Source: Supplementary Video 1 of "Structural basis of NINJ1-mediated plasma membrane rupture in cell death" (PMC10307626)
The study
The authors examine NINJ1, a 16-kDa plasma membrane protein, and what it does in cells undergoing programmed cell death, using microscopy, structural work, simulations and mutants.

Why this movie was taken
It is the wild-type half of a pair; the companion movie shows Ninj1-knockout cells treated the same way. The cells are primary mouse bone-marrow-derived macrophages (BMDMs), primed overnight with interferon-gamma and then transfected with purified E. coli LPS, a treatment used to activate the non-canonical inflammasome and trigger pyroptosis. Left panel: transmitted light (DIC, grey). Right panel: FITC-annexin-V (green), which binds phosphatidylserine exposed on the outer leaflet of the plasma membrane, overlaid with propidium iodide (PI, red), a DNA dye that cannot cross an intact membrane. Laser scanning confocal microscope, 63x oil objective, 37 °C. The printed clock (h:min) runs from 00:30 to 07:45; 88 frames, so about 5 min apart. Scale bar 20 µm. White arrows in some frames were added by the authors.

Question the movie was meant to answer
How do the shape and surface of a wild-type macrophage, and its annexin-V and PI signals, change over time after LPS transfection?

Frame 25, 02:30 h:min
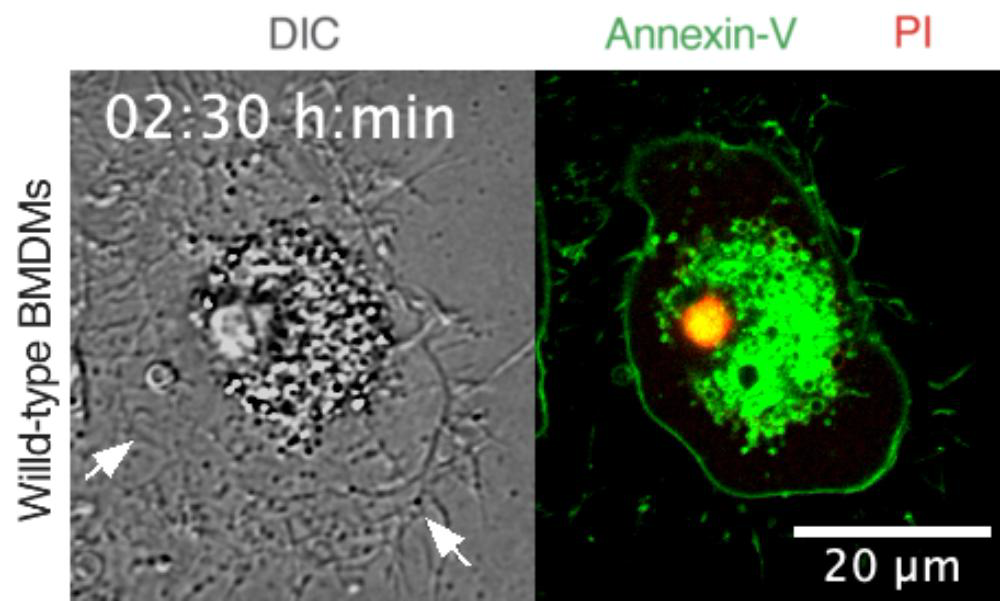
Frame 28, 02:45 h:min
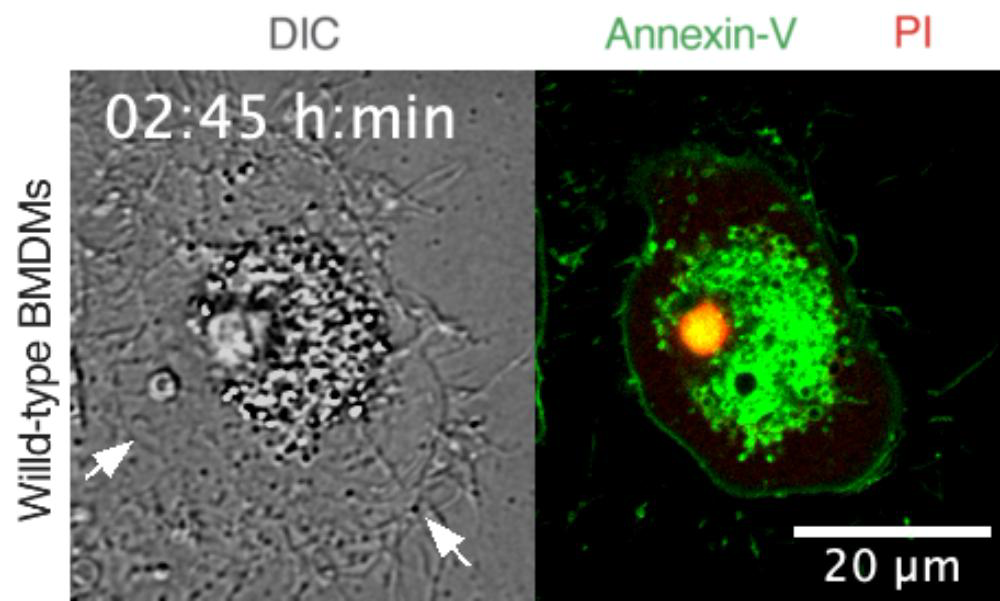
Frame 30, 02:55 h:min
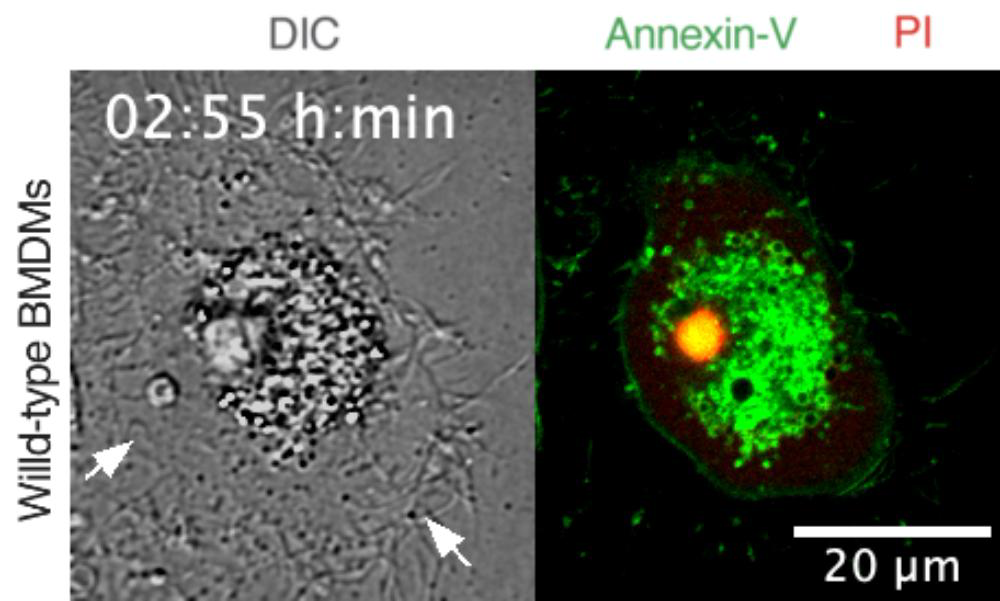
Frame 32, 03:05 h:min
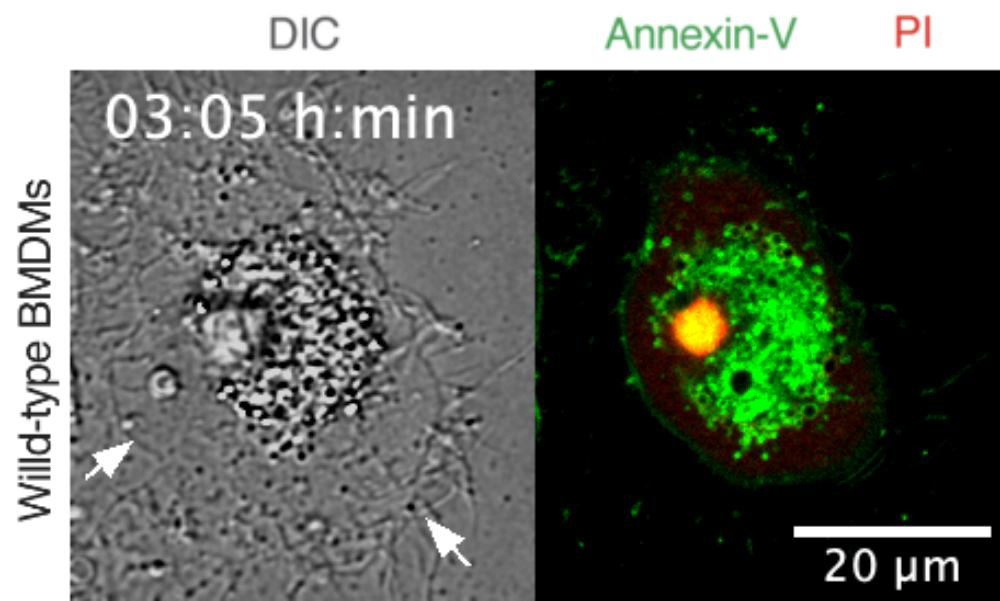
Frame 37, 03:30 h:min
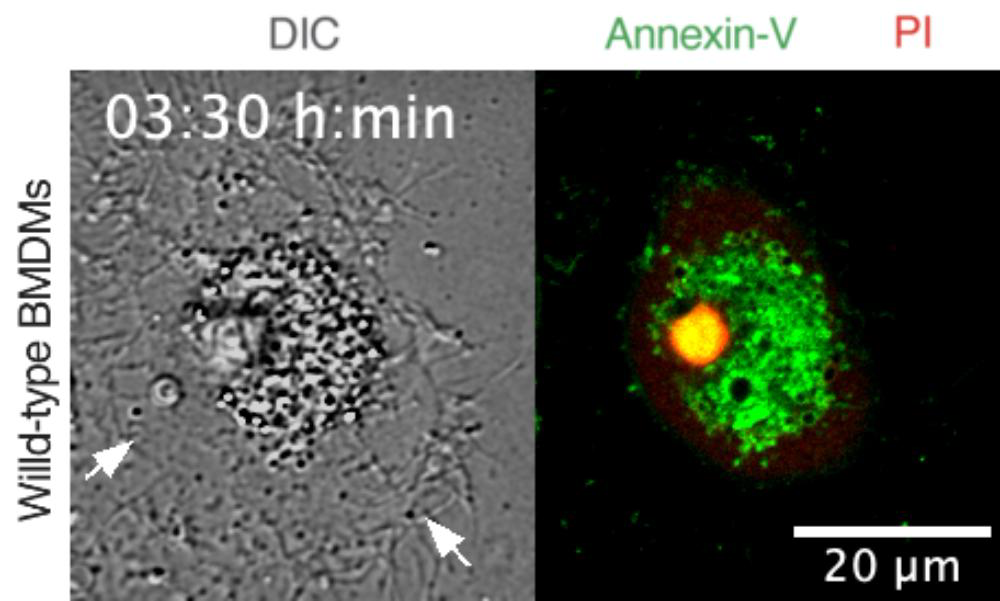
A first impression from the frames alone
Cytoplasmic PI haze starts about 40 min after nuclear PI and keeps a sharp border after the envelope is no longer traced. Frames: the nucleus takes PI at 01:40, but the cytoplasmic haze appears only at about 02:20, rises to about 03:30-04:00 and is still bounded at 07:45. It begins after annexin-V has entered and as the DIC edge is failing. Simple dye entry should not need 40 min. Inference: something makes PI-binding material newly accessible or newly concentrated, such as ribosomes or RNA compacting into a gel as soluble protein and ions leave, RNA unmasked from protein, or chromatin leaking. The sharp late border with neither DIC nor annexin-V marking a membrane suggests a coagulated remnant that may hold its own shape. According to the earlier notes, the knockout shows haze only briefly and early, so the timing may depend on NINJ1-driven leakage. Nuclear DNA absorbing the available PI first is a simpler alternative.

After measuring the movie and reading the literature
Late red haze in a dead cell's cytoplasm
In one dying wild-type macrophage, the DNA/RNA dye PI lights the nucleus first and becomes visible in the surrounding cytoplasm 35-40 minutes later, while the cell outline draws in but its interior landmarks stay put; the one NINJ1-lacking cell filmed showed only a brief early haze.

In the one wild-type macrophage filmed, PI marks the nucleus at 01:40, yet the organelle-free cytoplasm stays dark until 02:15-02:20. It then brightens to half-maximum near 02:40-02:45 and a plateau at about 03:10-04:10. The signal is real: uniform from 2 to 16 um from the nucleus, below one unit outside a border about 1 um wide.

The cause is unresolved. I first favoured a gel that contracts and concentrates its RNA. A direct test went against this. Between 02:25 and 03:40 or later the granular body kept its size (scale 0.997; 58 of 58 green and 87 of 90 DIC patches), and 16 of 16 marks in the top lobe stayed where they were, while the haze edge drew in by about 2 um from 02:35 to 03:50. So the outline retreats over a fixed interior. Neither the first reader's compacting gel, in the plane at least, nor a remnant that keeps its outline is supported. The annexin layer was also still present when haze appeared, 0.5-0.7 um outside it.

The haze does coincide with collapse: the annexin envelope falls from 1024 to 753 um2 between 02:15 and 02:55, and the authors label 'Bleb collapse' at 02:35. Vertical sinking of a deflating cell could bring retained cytoplasm into the section without moving marks sideways, but there is no z-stack. The delay may also be partly a display threshold, since the boxes are clipped to zero just before onset; a model needing such an offset is fitted, not measured, and envelope area predicts the rise poorly.

Slow dye accumulation is a serious rival, because nuclear signal climbs in parallel. RNA becoming accessible after rupture is another; chromatin leakage is disfavoured by the flat profile. Slow focus drift remains possible: substrate annexin fades and the nuclear section grows, although texture is stable.

In the one knockout cell, haze appears with nuclear PI, disappears within 15 minutes and never returns. That weakens a simple nuclear sink, but one cell per genotype with different display settings cannot establish NINJ1 dependence.

Extended Data Fig. 1f shows the faint red cytoplasm of this same cell without comment. Earlier work separates permeability from lysis and shows organelles retained in corpses, which fits the fixed interior. What is left as new is a modest, single-cell timing observation. Unclipped raw stacks, RNase treatment and several cells of each genotype would decide.

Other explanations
1) Delayed dye accumulation/nuclear sink, about 25%. For: green component of the nucleus, unsaturated, rises in parallel (63 at f15, 164 at f22, 243 at f32), though annexin-FITC or bleed-through may contribute; needs no contraction. Against: the knockout cytoplasm has haze in the same frame as nuclear PI, then loses it for good (1 cell).
2) RNA becoming dye-accessible after rupture, or chromatin release, about 20%. For: onset with collapse, fixed interior, absent late in the knockout. Against chromatin: no gradient from the nucleus. RNA unmasking is untested.
3) Slow focus drift, about 12%. For: substrate annexin fading, nuclear section growth, outline retreat. Against: stable hole, texture and tracked marks; the knockout ring also fades, so annexin fading need not mean drift.
4) In-plane contraction of the whole cytoplasm, about 2%: contradicted by a check, unless limited to a thin rim or the tracked marks are on the substrate.
5) Out-of-focus nuclear light or compression, about 1%.

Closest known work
Nearest: PMC10307626 (source, opened): NINJ1-dependent bleb collapse, haze visible but unremarked. Left as new: only the timing, flatness and fixed interior of the haze, in one cell. PMC5682879 (opened passages): dyes including PI enter pyroptotic macrophages at size-dependent rates and lysis follows permeabilisation; no late cytoplasmic PI in passages read. PMC10611922 (opened passages): organelles are retained in pyroptotic corpses while soluble protein leaves, in line with the immobile interior here; no RNA or cytoplasmic PI result found. PMC11695261 (opened passages): F-actin filopodia persist on corpses after rupture; no cytoplasmic nucleic-acid signal found. PMC9754625 (opened passages): siNINJ1 or glycine keeps ballooned morphology; PI as bulk readout. That PI also binds RNA is established knowledge, not from a paper opened here. Ten searches gave no report of delayed cytoplasmic PI.

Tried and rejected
In-plane gel contraction: my first preferred reading, contradicted by landmark tracking. Nuclear flare (flat profile). Sudden focus jump. Masking by annexin green: the boxes have little green at onset. Red inside the granular body not interpreted: strong green appears to lower red there. Ray profiles discarded: rays crossed green organelles and the scale bar. Noise-based black level failed (r=0.17). Envelope-area model fitted poorly. Knockout bleb area after f25 discarded, ring below threshold.

